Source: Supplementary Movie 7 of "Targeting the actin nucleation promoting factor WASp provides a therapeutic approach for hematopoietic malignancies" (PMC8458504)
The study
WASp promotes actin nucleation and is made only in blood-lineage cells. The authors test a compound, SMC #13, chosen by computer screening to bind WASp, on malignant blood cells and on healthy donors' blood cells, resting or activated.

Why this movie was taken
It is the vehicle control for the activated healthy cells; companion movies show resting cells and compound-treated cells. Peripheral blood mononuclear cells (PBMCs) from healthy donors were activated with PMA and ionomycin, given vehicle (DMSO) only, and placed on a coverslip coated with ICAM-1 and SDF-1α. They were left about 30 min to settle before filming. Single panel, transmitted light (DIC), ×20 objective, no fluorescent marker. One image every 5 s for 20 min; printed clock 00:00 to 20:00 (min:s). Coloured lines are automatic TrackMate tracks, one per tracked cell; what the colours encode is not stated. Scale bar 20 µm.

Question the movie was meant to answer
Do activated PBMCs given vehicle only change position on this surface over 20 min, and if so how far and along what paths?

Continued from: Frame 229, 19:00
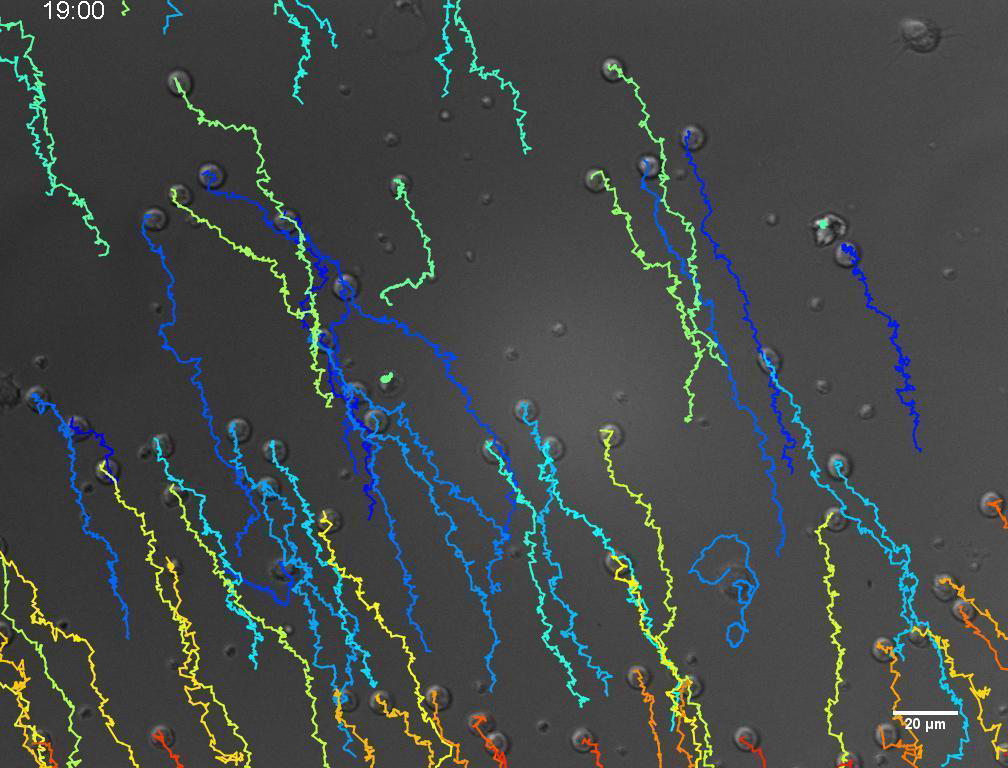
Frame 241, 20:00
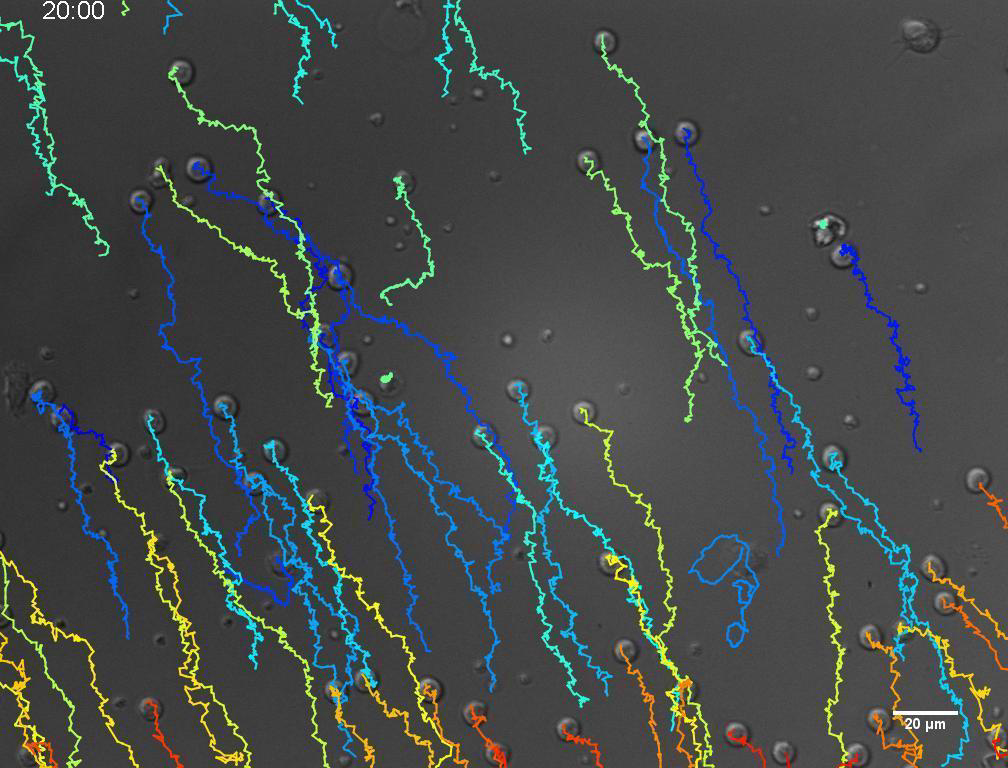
Over the final minute the same two behaviours continue: most of these activated lymphocytes are probably carried along, while very few crawl. The round cells advance about 2-11 µm, mostly the shared way, still without a front or uropod. The flattened lower cell moves roughly 8-10 µm to nearly close its loop, staying faint and broad with a ruffled margin, as expected of a cell that keeps rebuilding its protrusion in new directions. The textured cell at one edge is now wholly in view, spread to about 7 by 16 µm. Its margin keeps changing shape as it advances another 3 µm or so across the drift and meets a round cell, so it is very probably a crawling leukocyte rather than debris.

Holding remains variable. The upper cell that had lost its grip hardly moves, so it has probably re-tethered, perhaps through LFA-1. The cell beside the granular cluster stays stalled, while the freed lower-left cell slips about 5-6 µm, mostly early. The formerly pear-shaped cell stays flat and moves little, and the anchored round and large cells hold their places.

Cells given vehicle therefore do change position, but the mostly parallel, jagged paths largely seem to record drift with intermittent tethering. Thermal zigzags roughly double the length of the paths, so raw track length would overstate WASp-dependent motility.

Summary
PBMCs crawl when SDF-1α, through CXCR4, drives Rac- and Cdc42-dependent actin assembly (partly through WASp and Arp2/3), and LFA-1 on ICAM-1 turns that push into traction. Here few activated cells appear to engage this machinery. From 00:00 to 20:00 most lymphocytes stay round, about 8 µm across, without a visible front or uropod. They are probably carried by slow flow, because small bodies drift the same way at similar speed while attached cells hold still. Their grip is intermittent: one cell stalls from about 09:50 and lets go after 12:20, and another breaks free at about 15:00. A few cells do crawl. One lymphocyte spreads from about 01:30, puts out a ruffled lamella, turns against the drift by 04:00, trails a tail at 06:30, arcs across the drift at 16:30 and nearly closes a second loop by 20:00. A pear-shaped cell probably crawls across the drift until about 12:30, then flattens and turns. An upper cell probably crawls sideways until about 14:00, then rounds up and is swept away. A second broad, textured cell enters from about 18:15. A large cell with processes stays put throughout.

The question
Partly answered. Activated cells given vehicle do change position. Many cells tracked from the start end roughly 65-120 µm away at 20:00, about 3-6 µm per minute, along jagged, mostly parallel paths about twice that long. A few move 40 µm or less, and one round cell scarcely moves. The frames at 09:00, 16:30 and 20:00 show this clearly. Passive transport explains most of it. The round cells' paths behave as one shared drift plus jitter that is equal in all directions and grows with time almost as diffusion does. In the companion movie of resting vehicle-treated cells a similar drift of about 5-6 µm per minute appears; in that of activated, compound-treated cells the jitter is the same size but the shared drift is nearly absent. So drift varies between recordings without telling us about WASp, and a difference in track length between the movies could come from flow alone. Only the flattened cell (04:00, 06:30, 16:30, 20:00) gives strong evidence of crawling. It ends only about 20-25 µm from its start after a much longer looping path. The movie alone cannot show WASp's role or a compound effect.

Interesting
1. The flattened cell repeatedly turns without obvious guidance, its ruffled lamella moving to a new side each time. It could be a distinct subset, or a lymphocyte that rebuilds protrusions. A faint cell with a similar looping path appears in the resting vehicle movie, so activation may not be needed. In other work T cells on ICAM-1 can crawl against flow (PMC10651737), but this cell does not hold an upstream heading. I am sure it crawls and unsure of its identity. Lineage staining after filming (CD3, CD14, CD56), live actin imaging and SMC #13 would test this.

2. Most activated cells grip weakly and reversibly, although PMA is expected to strengthen LFA-1 adhesion. CXCR4 loss, poor coating or low integrin activation could explain it. I am fairly sure of the weak grip and unsure of the cause. Measuring CXCR4 and active LFA-1, blocking LFA-1, and comparing fixed cells or beads in a sealed chamber would separate tethering from flow.

3. The large anchored cell keeps fine processes throughout, on one side from 00:00 and on both sides from about 05:00. They hold nearly the same bearings until 20:00 while its body becomes more angular. Such stable processes suit retraction fibres or fixed anchors better than active probing. It may be a monocyte. I am fairly sure the processes persist and unsure what they are. High-magnification actin and CD14 imaging, with formin or Arp2/3 inhibitors, would help.

